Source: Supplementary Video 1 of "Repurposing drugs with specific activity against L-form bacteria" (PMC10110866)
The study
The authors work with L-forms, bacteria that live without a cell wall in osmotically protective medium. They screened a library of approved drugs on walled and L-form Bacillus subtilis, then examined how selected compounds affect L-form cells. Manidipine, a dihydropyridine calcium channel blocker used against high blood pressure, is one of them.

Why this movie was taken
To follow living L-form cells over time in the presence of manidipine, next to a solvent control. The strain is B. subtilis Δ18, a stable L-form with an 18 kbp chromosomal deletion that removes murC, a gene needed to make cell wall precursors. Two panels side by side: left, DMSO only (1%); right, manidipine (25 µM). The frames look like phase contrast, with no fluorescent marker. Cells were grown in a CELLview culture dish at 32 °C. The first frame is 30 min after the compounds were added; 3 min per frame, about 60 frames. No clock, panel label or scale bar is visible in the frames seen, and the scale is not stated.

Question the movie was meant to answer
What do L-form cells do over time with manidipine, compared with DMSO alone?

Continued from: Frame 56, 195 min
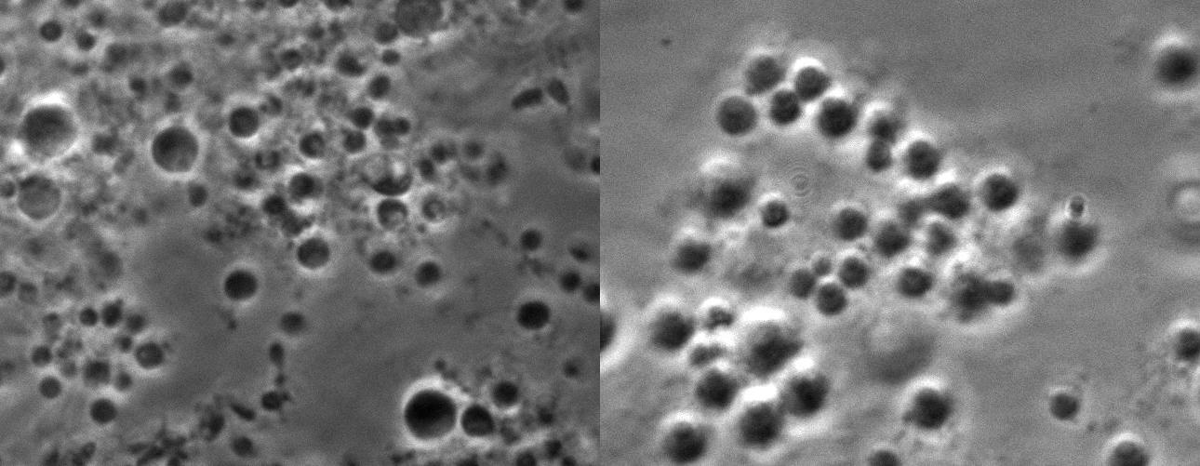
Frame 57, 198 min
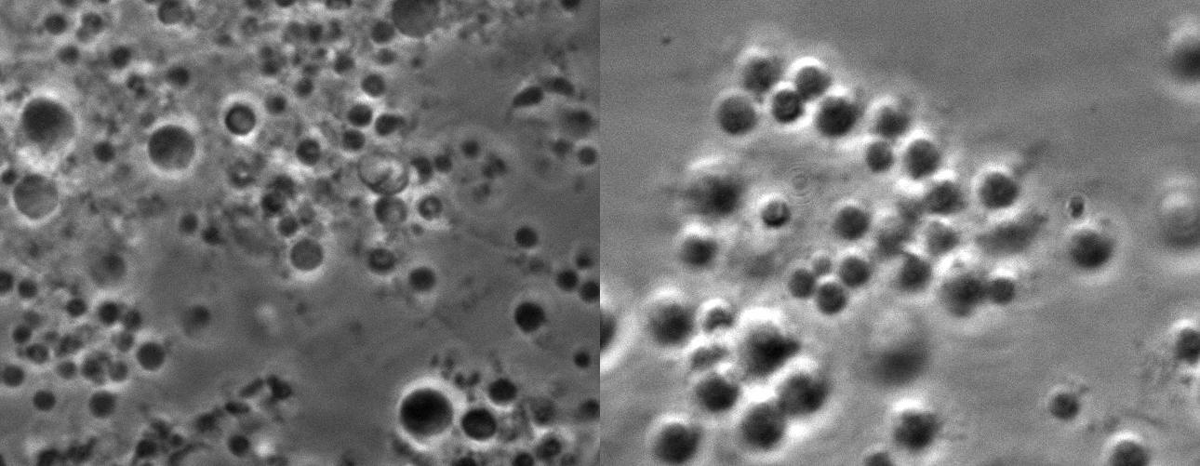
The DMSO L-forms show membrane persisting where cytoplasmic density falls. The wide central body, with a dark crescent at 195 min, is now a pale disc with a continuous rim and curved internal lines. It may be a large vacuole-like vesicle with folded membrane inside, or a cell that has leaked its contents, though a change in tilt could contribute. The dark cell below that cluster is gone from its place, and a blurred disc lies nearby, so it probably moved and lifted rather than lysed. The paler sphere of the left-hand group is smoother and more uniformly grey, so defocus probably explained its granularity. The progeny below it stay dark but have shifted, with more small bodies among them.

With manidipine, the outermost cell again separates from the small body, so their contact remains a passing one. The pale right-margin cell becomes a tapered smear in one step, probably moving or tilting rather than extending a tube, although deformation is possible. Other cells keep their size and density.

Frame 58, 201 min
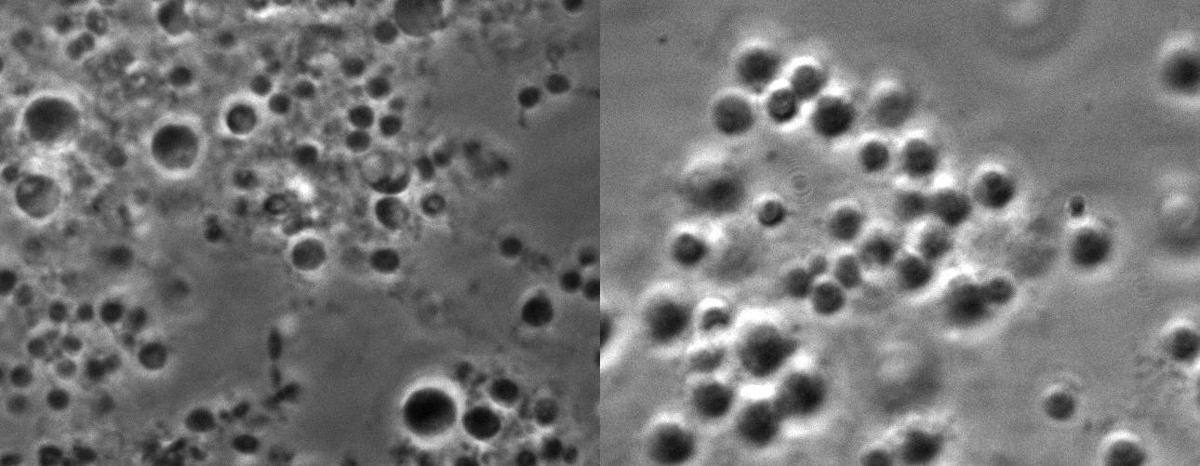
The DMSO L-forms still hold cytoplasm around internal compartments. The wide central body, a pale disc at 198 min, again has a dark crescent beneath its pale region, so I now think leakage of all its contents unlikely; a large enclosed vesicle probably pushes the cytoplasm aside, and tilting changes how much shows. The lower large sphere of the left-hand group is also unevenly dark, which may reflect similar compartments. Near the right edge, a wedge-shaped body has become rounder with a short tail, as tension would do to a deformed cell. The beaded strand near the lower edge is upright again, probably turning freely.

With manidipine, the tapered right-margin cell fades to a faint patch and the blurred cell below the group becomes a dim ring, probably lifting from the surface, though lysis remains possible for the first. Within the group, indistinct cells become round and dark, probably settling rather than newly formed. Proliferation remains arrested.

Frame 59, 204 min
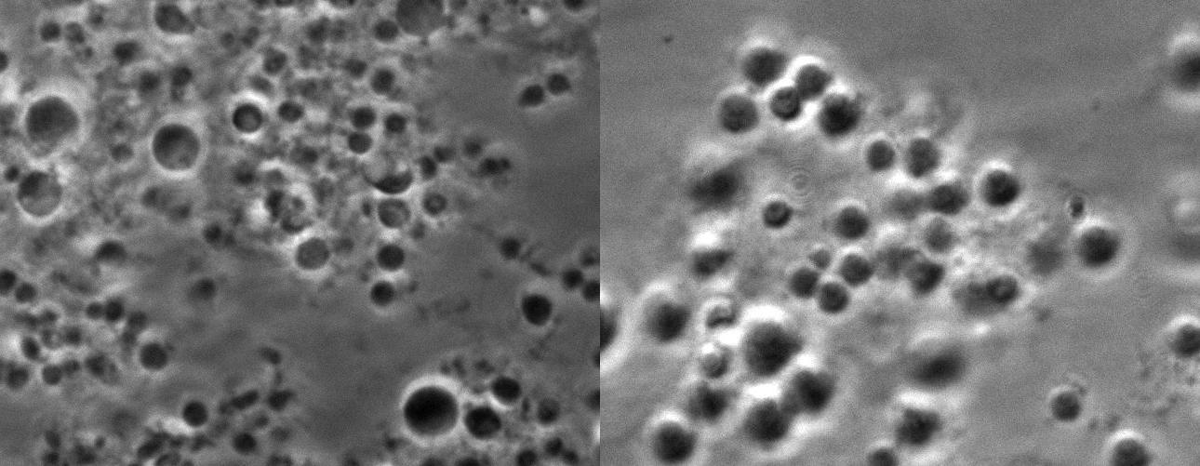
The manidipine L-forms are still lifting and settling with their contents intact, rather than dividing. The cell below the group, a dim ring at 201 min, is a dark oval body by 204 min, so it had not lysed; its oval form may be tilt or true deformation. The faint right-margin patch also darkens slightly, which weakens my lysis alternative there. A small oval cell within the group becomes round, as tension would do to an unwalled cell released from its neighbours. Meanwhile, the large cell of a pair at the group's right side turns pale and granular in one step, and a pale cell at the upper edge fades: lifting or lysis. None buds.

In DMSO, a knot of curved dark pieces around pale spaces appears left of the wide central body, perhaps a vesicle-filled cell fragmenting, or material coming into focus. The central body keeps its dark crescent, supporting a lasting internal vesicle. The upright beaded strand is shorter and bends over its dark end body, still turning as a loose chain, and a dark cell appears below the cluster, probably having drifted in or settled.

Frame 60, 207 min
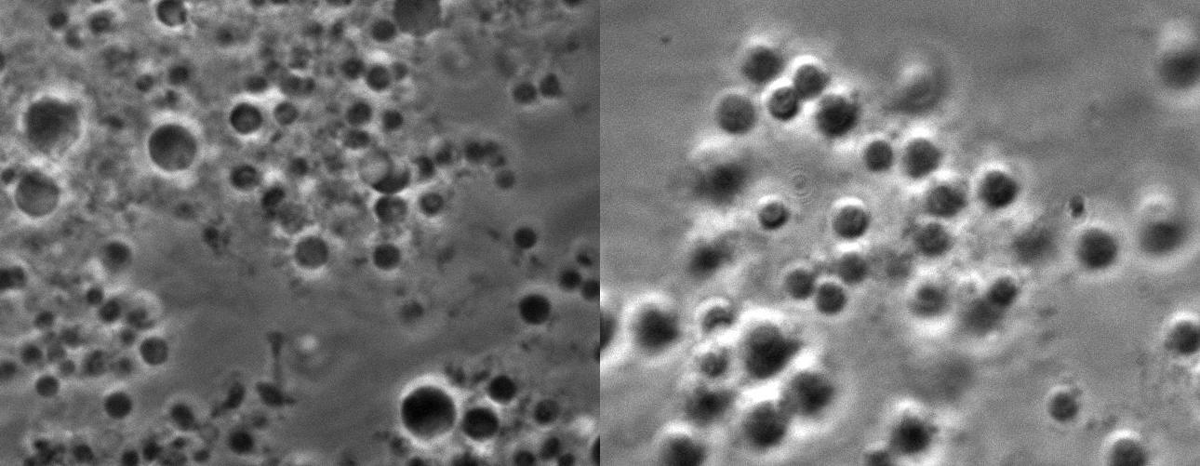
The manidipine L-forms are still loosely held bodies that keep their contents and make no progeny. In the pair at the group's right side, the large cell that had turned pale and granular is again a smooth grey body, with its small dark partner now set more clearly beside it. I therefore withdraw lysis there; the two probably tilted or rolled against each other, since neither is visibly drawn out. The oval cell below the group fades to a dim patch in one step, repeating its earlier lifting, and the upper-edge cell reappears as a pale disc, so it had not vanished, though whether it has lost contents is unclear. A blurred dark cell becomes prominent beyond the right margin, too quickly for growth.

In DMSO, the central body keeps its crescent and rounded pale compartment, supporting a lasting vesicle. The nearby knot loses most of its curved dark pieces, leaving paler rounded bodies, from either fragmentation or defocus. Near the lower edge, a thin straight thread now joins a dark body to a small cap, so the strand's units remain tethered and bodies that look separate need not be. The dark cell below the cluster shifts and blurs, probably lifting.

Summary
Unable to build a wall, these L-forms multiply by reshaping surplus membrane, without a rigid shape. In DMSO, lobes rearranged by 54 min, a detached body stretched into a teardrop at 78 min and was two bodies by 102 min, and small bodies accumulated; drift and settling added some. Two spheres deformed between 105 and 126 min. One tube was replaced by small bodies between 144 and 147 min, another became a row of beads by 153 min, and nearby lobes resolved into about a dozen dark bodies by 168 min, most retained later. The teardrop's two bodies moved apart by 171 min, so scission there was probably complete; a thin thread at 207 min shows that tethers can persist elsewhere. A few cells probably lysed.

Manidipine cells stayed rounded and dark, without clear budding, but they grew. Of the cells that could be followed, nearly all widened steadily, by a median of about 10% at 54 min, 25% at 102 min and 38% at 150 min, or roughly 2.6 times the initial volume if spherical. Two of the largest did not widen, which argues against focus as the cause up to 150 min; later sizes are less certain. Later paling was mostly reversible, favouring lifting or tilting, but one cell left a faint ghost at 84 min and probably lysed.

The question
DMSO cells remodel and proliferate; manidipine cells persist as separate spheres that enlarge, with little or no progeny formation and no mass lysis. The drug therefore blocks division rather than growth in this field. The contrast between 30 and 150 min shows this best: small dark bodies rise about threefold in the DMSO field, while the drug-treated field gains few and its group keeps nearly the same membership. The 144–171 min frames support DMSO fragmentation, and 180–207 min shows the block persisting.

The movie answers the proliferation question clearly for these fields, but the overall question only partly. It shows one dose and one field per condition, the starting populations differed, and drift complicates counts. It cannot reveal the target, viability, reversibility or the source of the added membrane.

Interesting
First, manidipine cells enlarge without dividing. Their surface nearly doubles by 150 min, whereas pure lipid bilayers rupture at area strains of a few per cent (PMC8564416), so membrane was probably added, or unfolded from a store. B. subtilis mutants with too little membrane fluidity grow and change shape but fail at scission (PMC5390494); these cells mostly fail even to change shape, so volume may keep pace with surface, leaving nothing to deform. Osmotic swelling could contribute. Confidence: high for enlargement, low for cause. Measure volume and membrane area by three-dimensional imaging, track lipid incorporation and fluidity, vary osmolarity and wash out the drug.

Second, some large DMSO cells contain persistent pale compartments; the central body shows them beside a dark cytoplasmic crescent from about 171 to 207 min. Surplus membrane may fold inward and form vesicles, which in Listeria L-forms can become progeny (PMC5123018). Confidence: fairly high for compartments, low for origin. Combine cytoplasmic GFP, membrane dye and an extracellular tracer.

Third, two isolated DMSO spheres, one in the upper left and one near the lower edge, widen by about 45% and 35% between 30 and 207 min without visibly dividing, while others fragment; a third swells abruptly near 60 min and then stops. Proliferation may require a threshold of surplus area or a mechanical trigger. Confidence: fairly high for persistence, low for the threshold. Track lineages in confinement, then raise membrane synthesis or reduce cell volume osmotically.

